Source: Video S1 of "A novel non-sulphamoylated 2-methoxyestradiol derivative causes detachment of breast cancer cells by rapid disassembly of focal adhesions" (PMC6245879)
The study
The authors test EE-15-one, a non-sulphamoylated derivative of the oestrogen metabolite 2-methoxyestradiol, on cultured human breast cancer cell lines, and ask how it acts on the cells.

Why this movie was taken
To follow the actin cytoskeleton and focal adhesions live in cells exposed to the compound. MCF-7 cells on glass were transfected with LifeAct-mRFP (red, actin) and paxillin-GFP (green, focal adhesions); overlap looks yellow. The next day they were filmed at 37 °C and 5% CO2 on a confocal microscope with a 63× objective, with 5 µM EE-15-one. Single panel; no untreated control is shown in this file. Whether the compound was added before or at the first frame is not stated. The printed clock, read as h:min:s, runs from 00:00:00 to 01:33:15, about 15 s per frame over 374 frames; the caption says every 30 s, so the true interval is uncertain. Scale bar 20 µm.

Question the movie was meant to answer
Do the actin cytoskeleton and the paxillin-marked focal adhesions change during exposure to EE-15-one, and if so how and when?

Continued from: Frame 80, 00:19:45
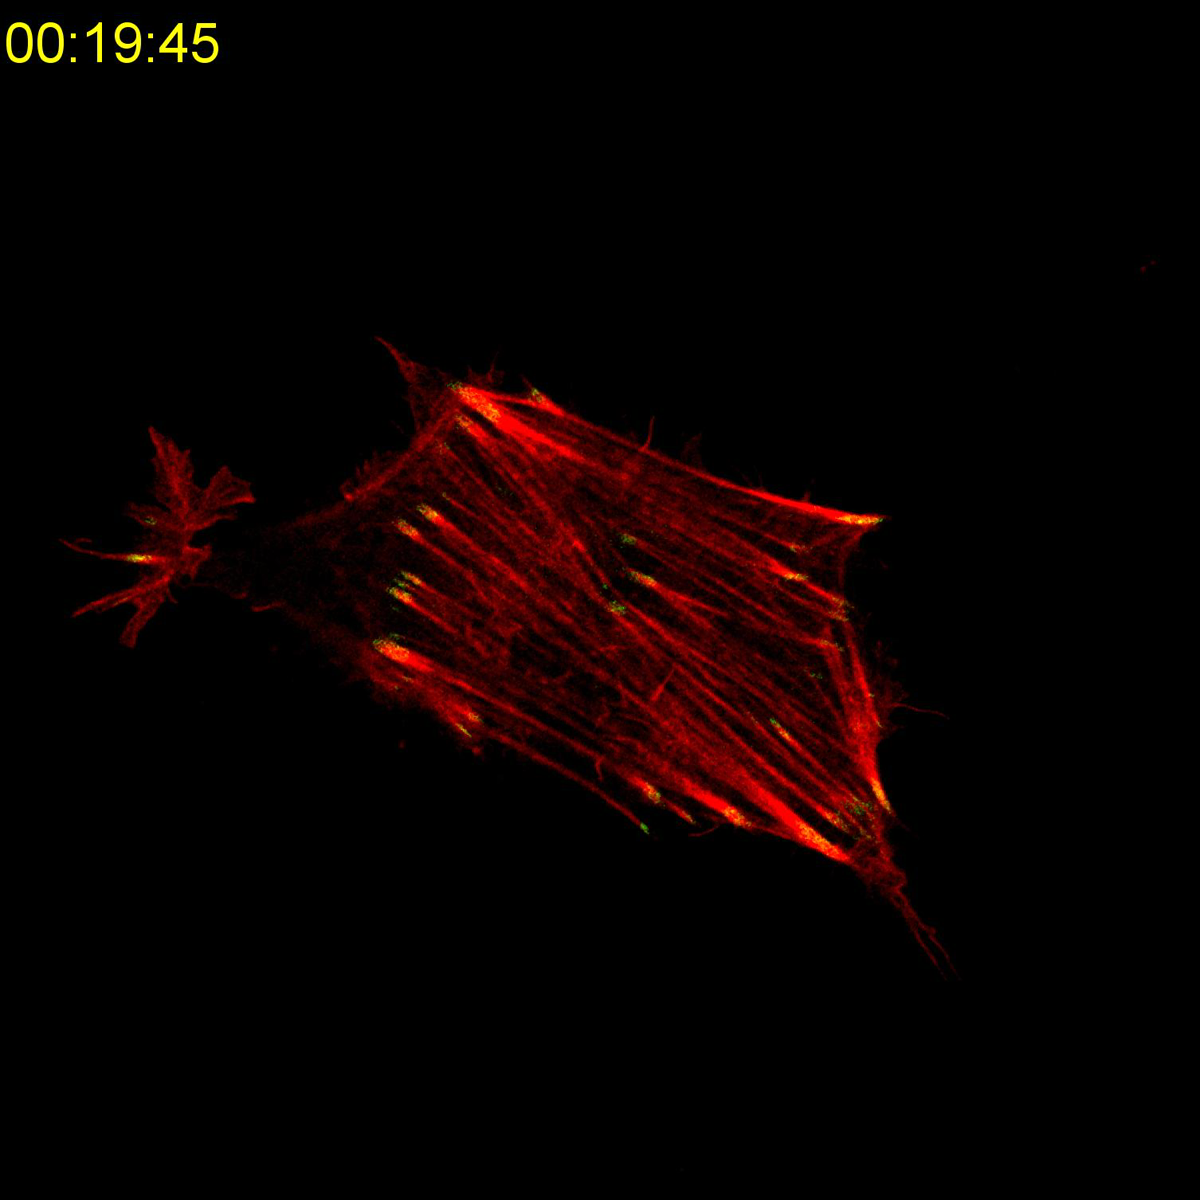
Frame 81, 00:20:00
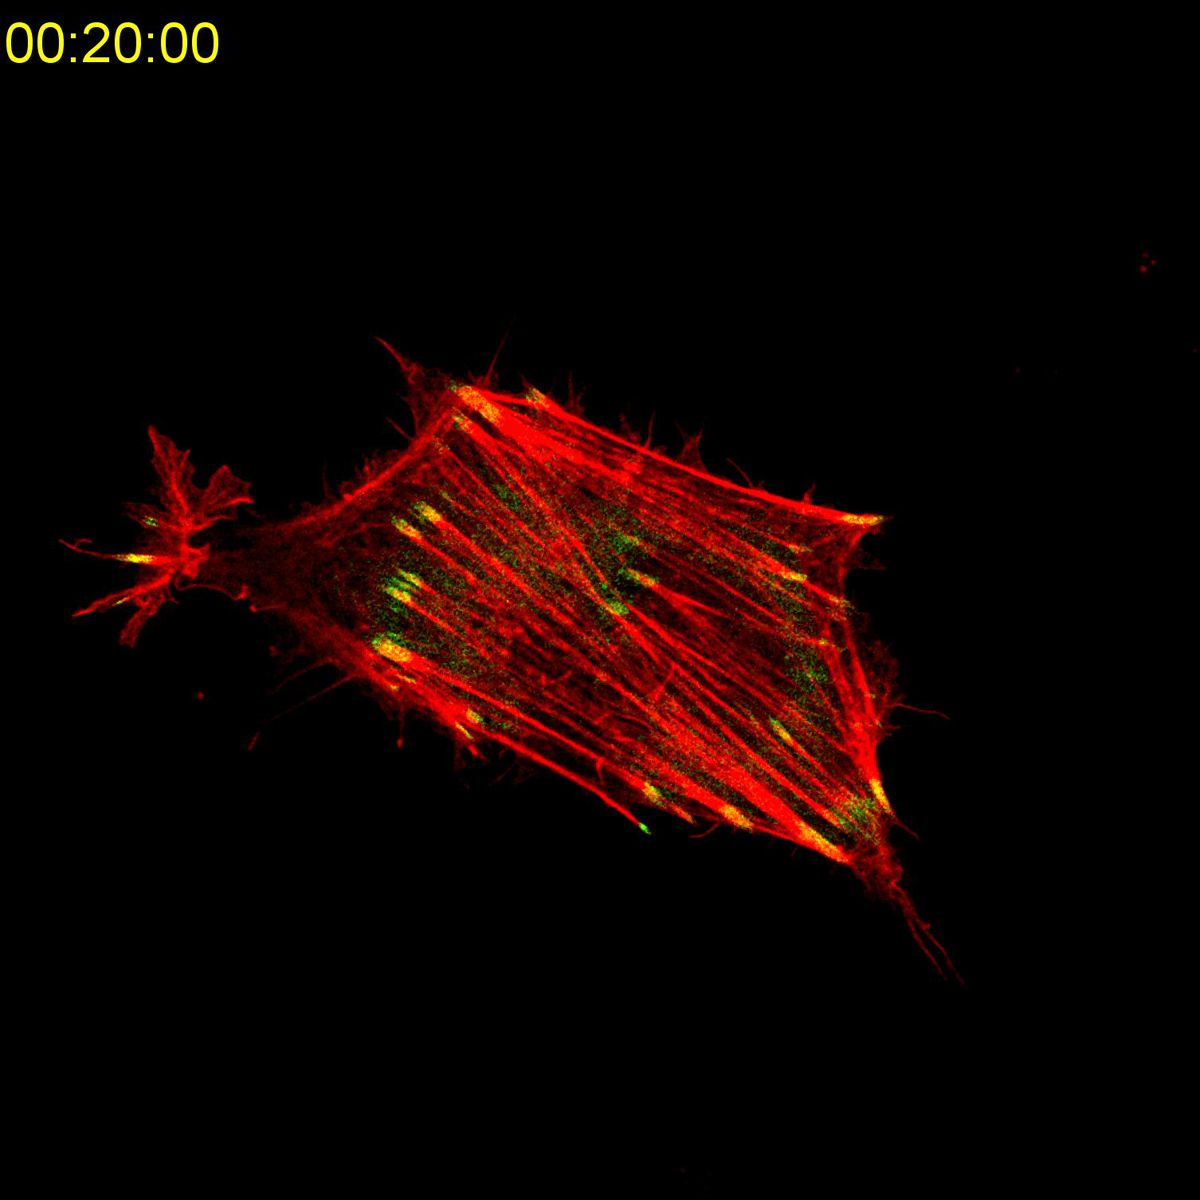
The cell keeps the same stress fibre and adhesion arrangement over these 15 seconds. LifeAct and paxillin brighten everywhere at once, as at 00:11:30, while the plaques at both ends and beneath the body keep their positions and fibre partners. A focus or detector correction explains this better than a sudden burst of actin assembly or paxillin recruitment. The paxillin haze between plaques is probably the cytoplasmic pool, and the fine protrusions now visible along the margins were probably already there.

Because the haze now matches that at 00:11:30, the two moments can be compared fairly. The neck to the satellite, then only thin strands, is now a continuous actin sheet bounded by concave bundles, and the fibres under the body are sparser, so both changes are real. The tail-side plaques stay at their inward positions, and the plaques of the upper corner and part of the tail-side margin have weakened more than the rest, which supports slight yielding of these anchors. The satellite's upper plaque is detectable again, so its apparent loss was partly loss of detection. No widespread adhesion disassembly or clear compound effect is evident.

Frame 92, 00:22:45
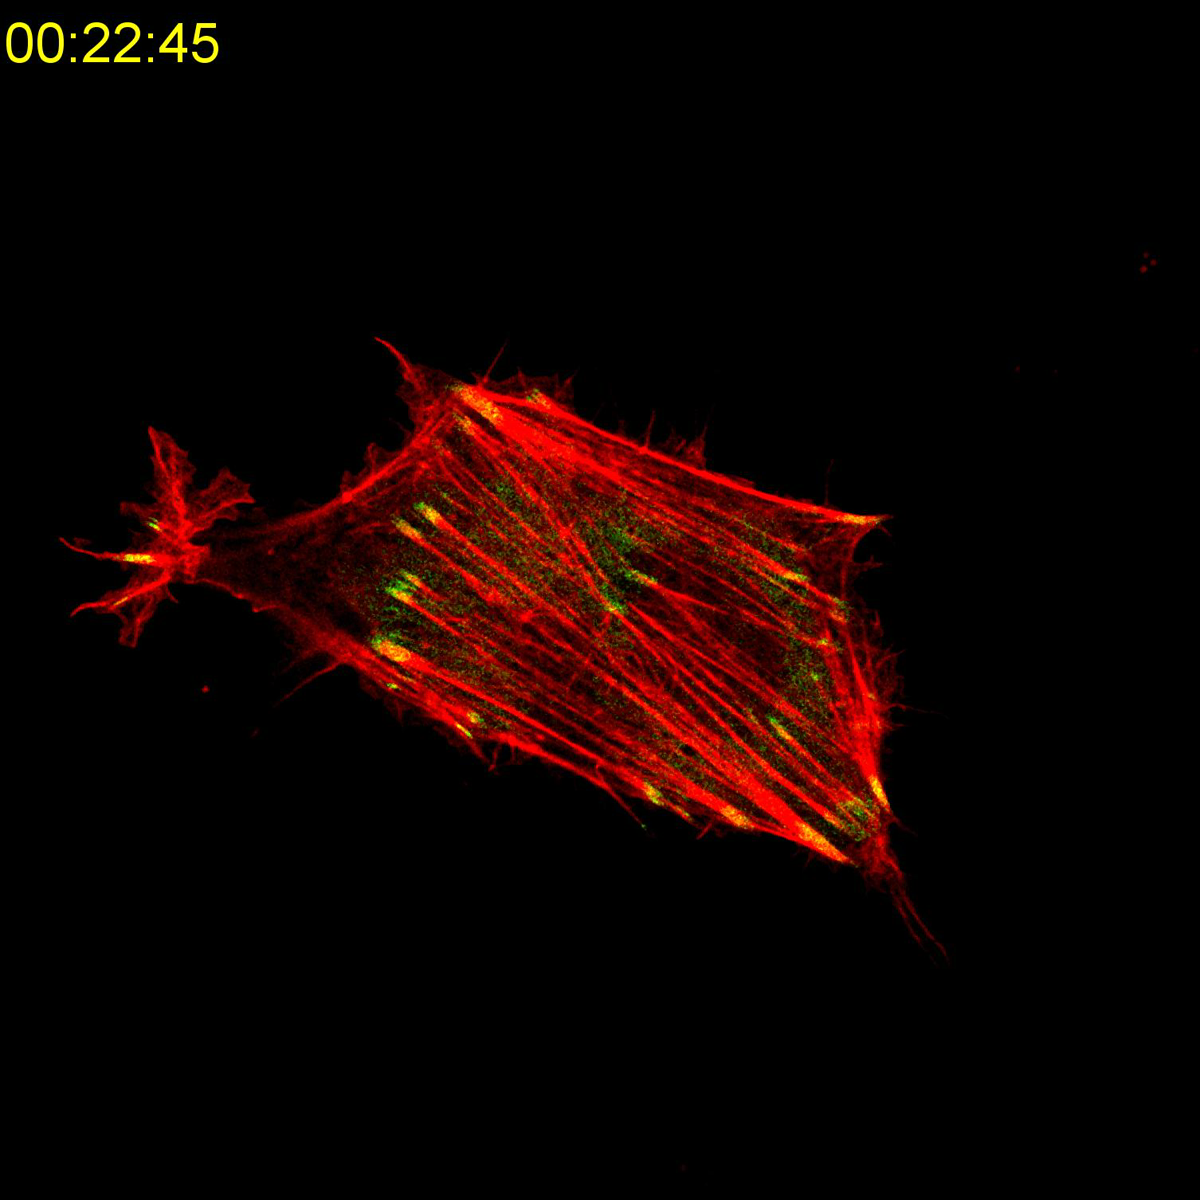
The cell now takes apart one small adhesion while keeping its main anchors loaded. A small, isolated paxillin plaque on the lower margin, at the tip of a long stress fibre, shrinks over the whole interval to a faint trace, losing about four-fifths of its signal and fading fastest in the last half-minute. The fibre's outer end thins to a fine strand, and the edge beside it draws in. Neighbouring plaques stay in place at nearly constant brightness, and the diffuse paxillin signal is as strong at the end as at the start, so bleaching or dimming alone cannot explain the loss. This is the clearest single disassembly so far. Its load is probably shifting to the adjacent anchors, but whether tension pulled it off or turnover weakened it first is not resolved.

The visible ends of the tail's retraction strands move back and forth by 1–2 µm and finish about 2 µm shorter, too variable to show that their hold on the glass is giving way. Meanwhile a thin web of actin fills in between spikes at the upper corner, so edge actin assembly continues. One small adhesion lost is within normal turnover and does not demonstrate a compound effect.

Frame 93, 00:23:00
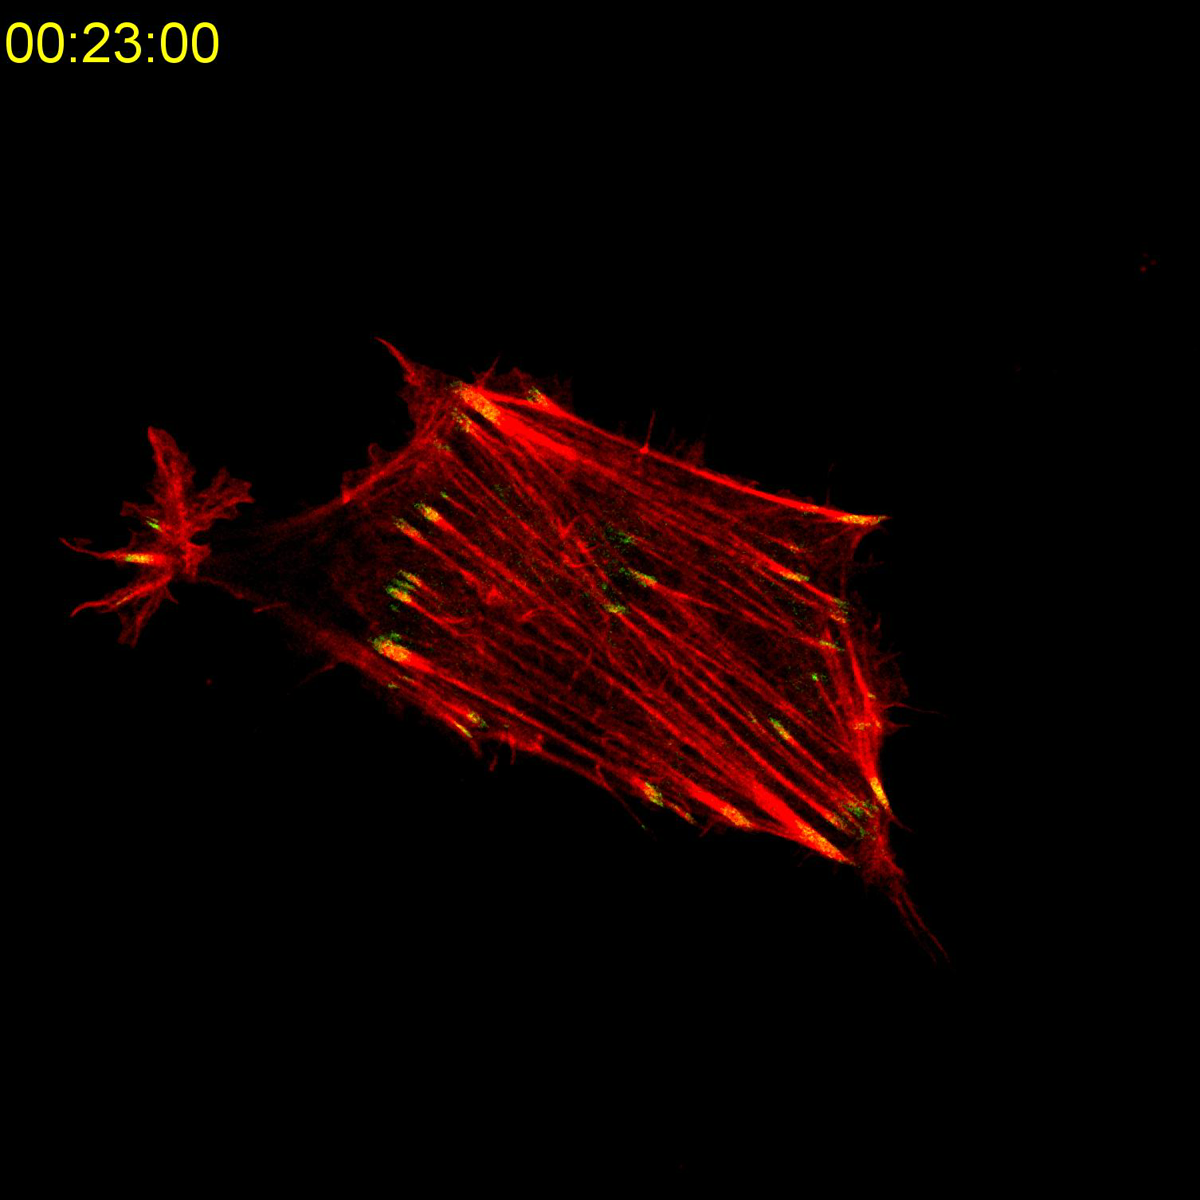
The cell's tension-bearing system does not visibly change over these 15 seconds. The paxillin plaques at both ends and beneath the body stay at the same sites and on the same stress fibres, so anchorage still balances pull. The faint paxillin trace left by the dismantled lower-margin adhesion, and the thin actin strand leading to it, also persist, as do the tail strands, so neither retraction advances measurably.

LifeAct and paxillin dim together across the cell and satellite, reversing the earlier step-like brightenings. A detector or focus change is more likely than abrupt actin depolymerisation, because the fibres and plaques keep their shape. The paxillin haze between plaques nearly vanishes, but a loss of this probably cytoplasmic pool from view is not evidence of recruitment into adhesions. The neck to the satellite dims far more than the body, while short curved actin filaments stand out more clearly beside the still-sharp plaques. Both fit a section slightly closer to the glass, with the neck raised and the curved filaments near the basal surface. No compound effect is evident in this step.

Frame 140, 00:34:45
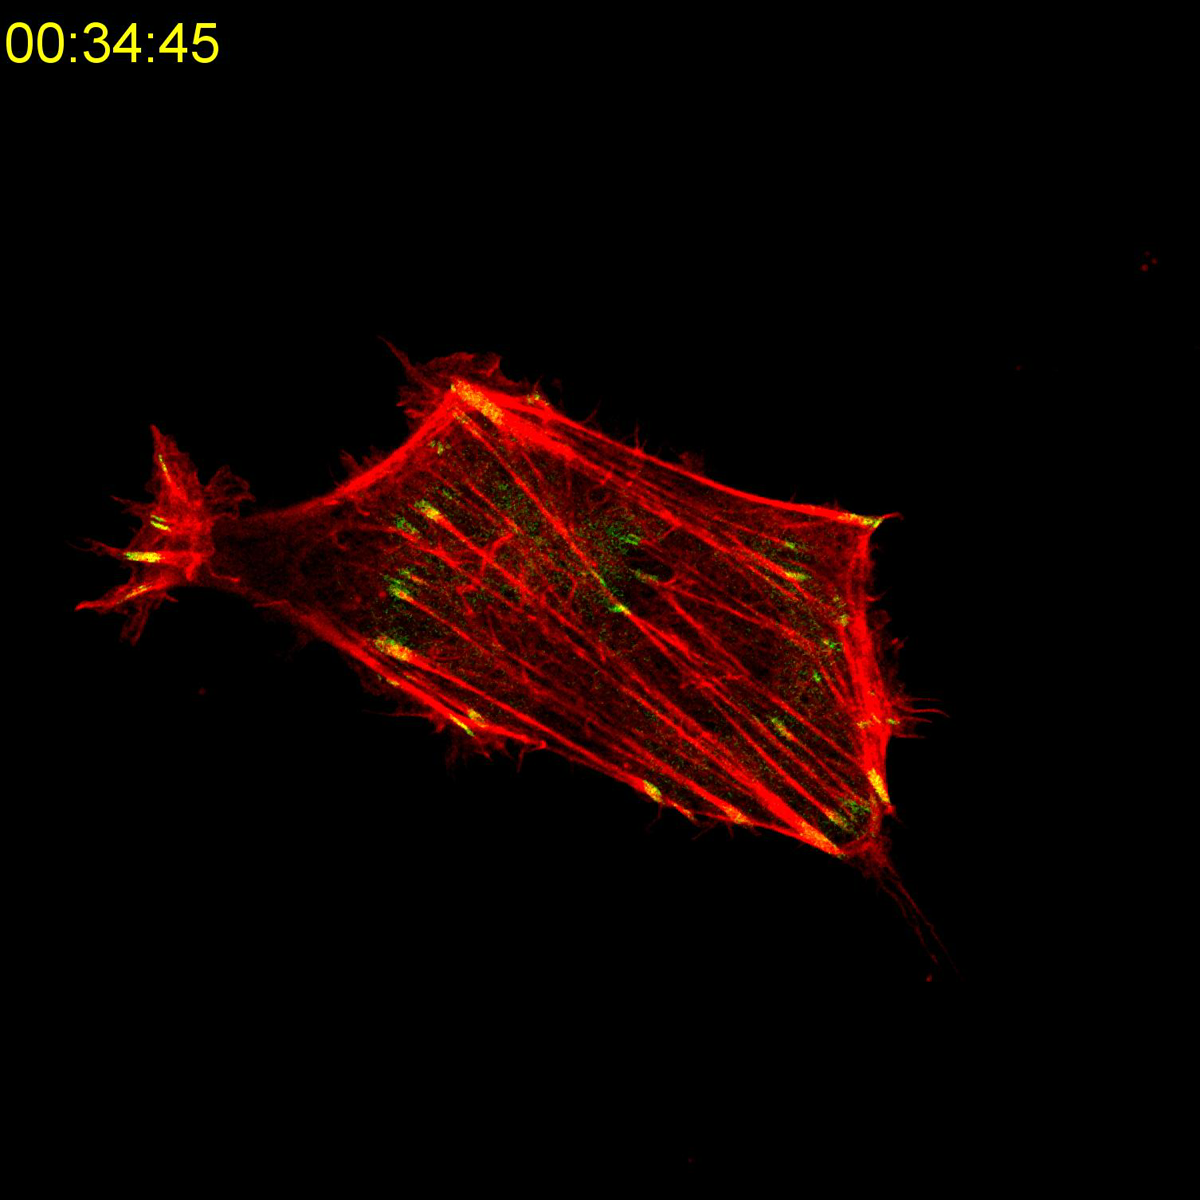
The cell is shifting the balance of contractile actin from its interior to its margins while keeping its anchors. The close-set parallel fibres beneath the body become sparser still, with wider gaps from about 00:27–00:29, while the concave bundle along the satellite-facing margin widens from about 1 to 1.5 µm and the tail-side margin stays thick. The paxillin haze rises from about 00:29, which suggests a slightly higher focal plane and could exaggerate the marginal gain. Yet at equal haze the interior still loses LifeAct relative to the rim, so part of the shift is real. The curved actin filaments also become more obvious in the gaps.

The large plaques hold their sites and the outline barely shrinks, so the fibres reorganise under nearly isometric tension. Some fibres have probably fused or disassembled, shifting load to the edge. One lower-margin plaque and one central plaque weaken, while the satellite gains a new paxillin streak from about 00:31, so adhesions are not lost generally.

In the last two minutes a ruffle-like actin fringe spreads at the upper corner. RhoA-driven contractility would fit the marginal bundling but not the interior thinning, and without a control the compound's role remains unproven.

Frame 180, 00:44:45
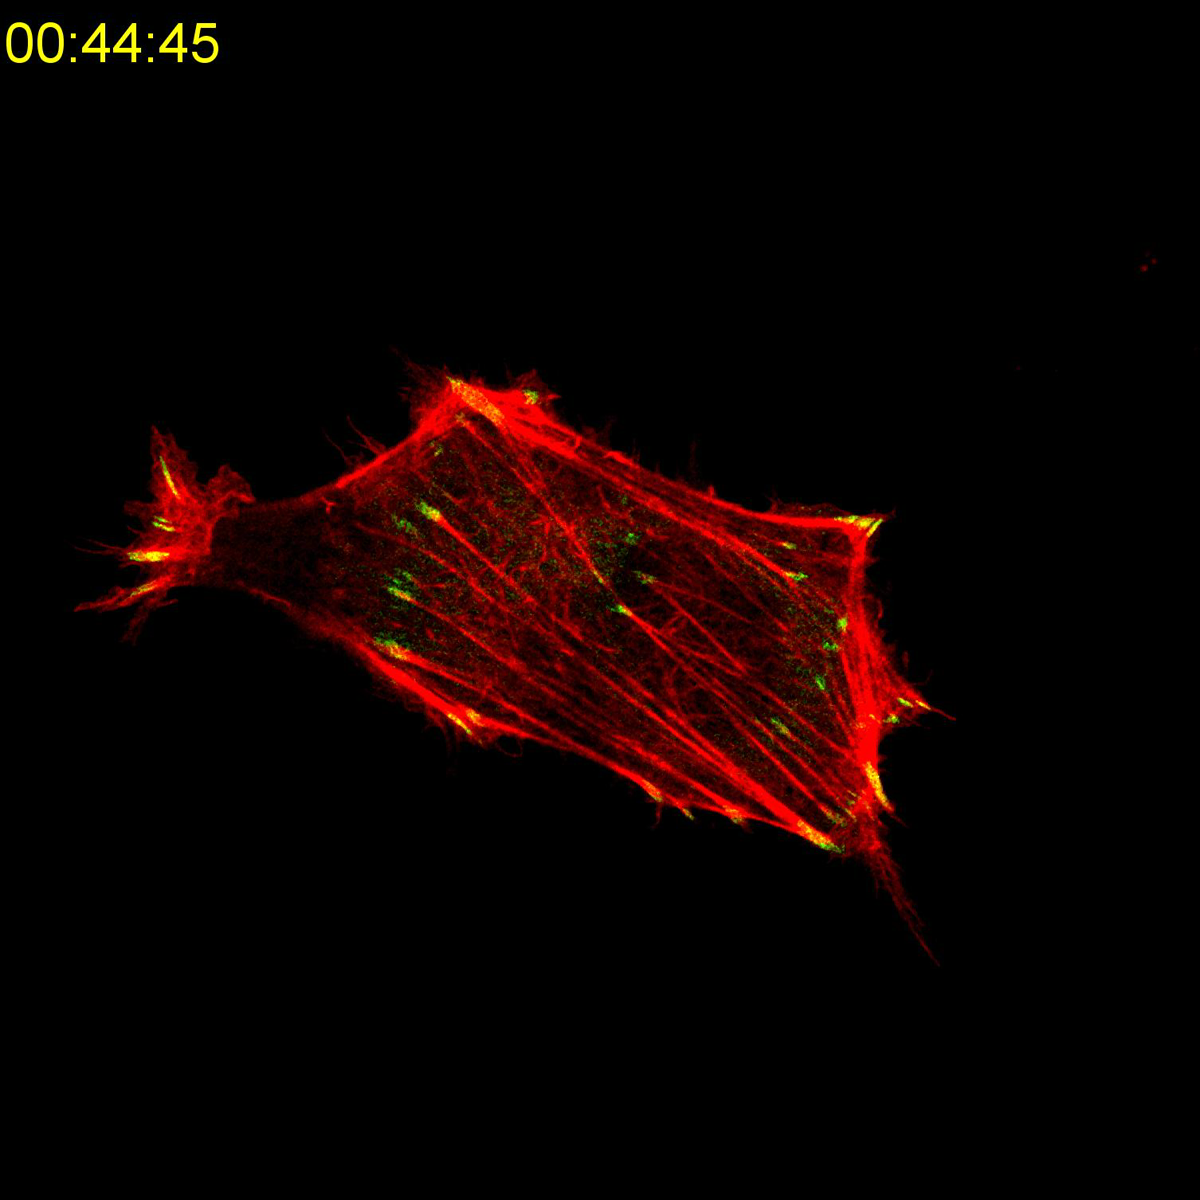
The cell is trading fine edge actin for new anchorage while slowly drawing its margins inward. On the edge above the tail, a cluster of filopodia consolidates by about 00:38 into a small pointed protrusion. A paxillin streak forms in it by about 00:39, and a second appears nearer the tip by about 00:43–00:44 as the first strengthens. Actin polymerisation probably pushed this edge out, letting new adhesions form stepwise and catch tension. The plaque at the corner farthest from the satellite grows broader and splits into streaks, a small plaque beside the opposite corner becomes clearer, and the satellite's new paxillin streak strengthens. Two lower-margin plaques weaken, so this is turnover in favour of protruding sites rather than general adhesion loss.

The margin between those two corners bows inward by roughly 1–2 µm with its large plaques in place, which fits sustained contraction. The ruffle-like fringe shrinks back early.

The satellite-facing bundle persists, dimming only slightly as the diffuse paxillin haze drops, so a focus change rather than lost bundling may explain it. Curved filaments become more prominent under the body as the haze falls. The cell still assembles adhesions 45 minutes in; without a control, the compound's role remains unproven.

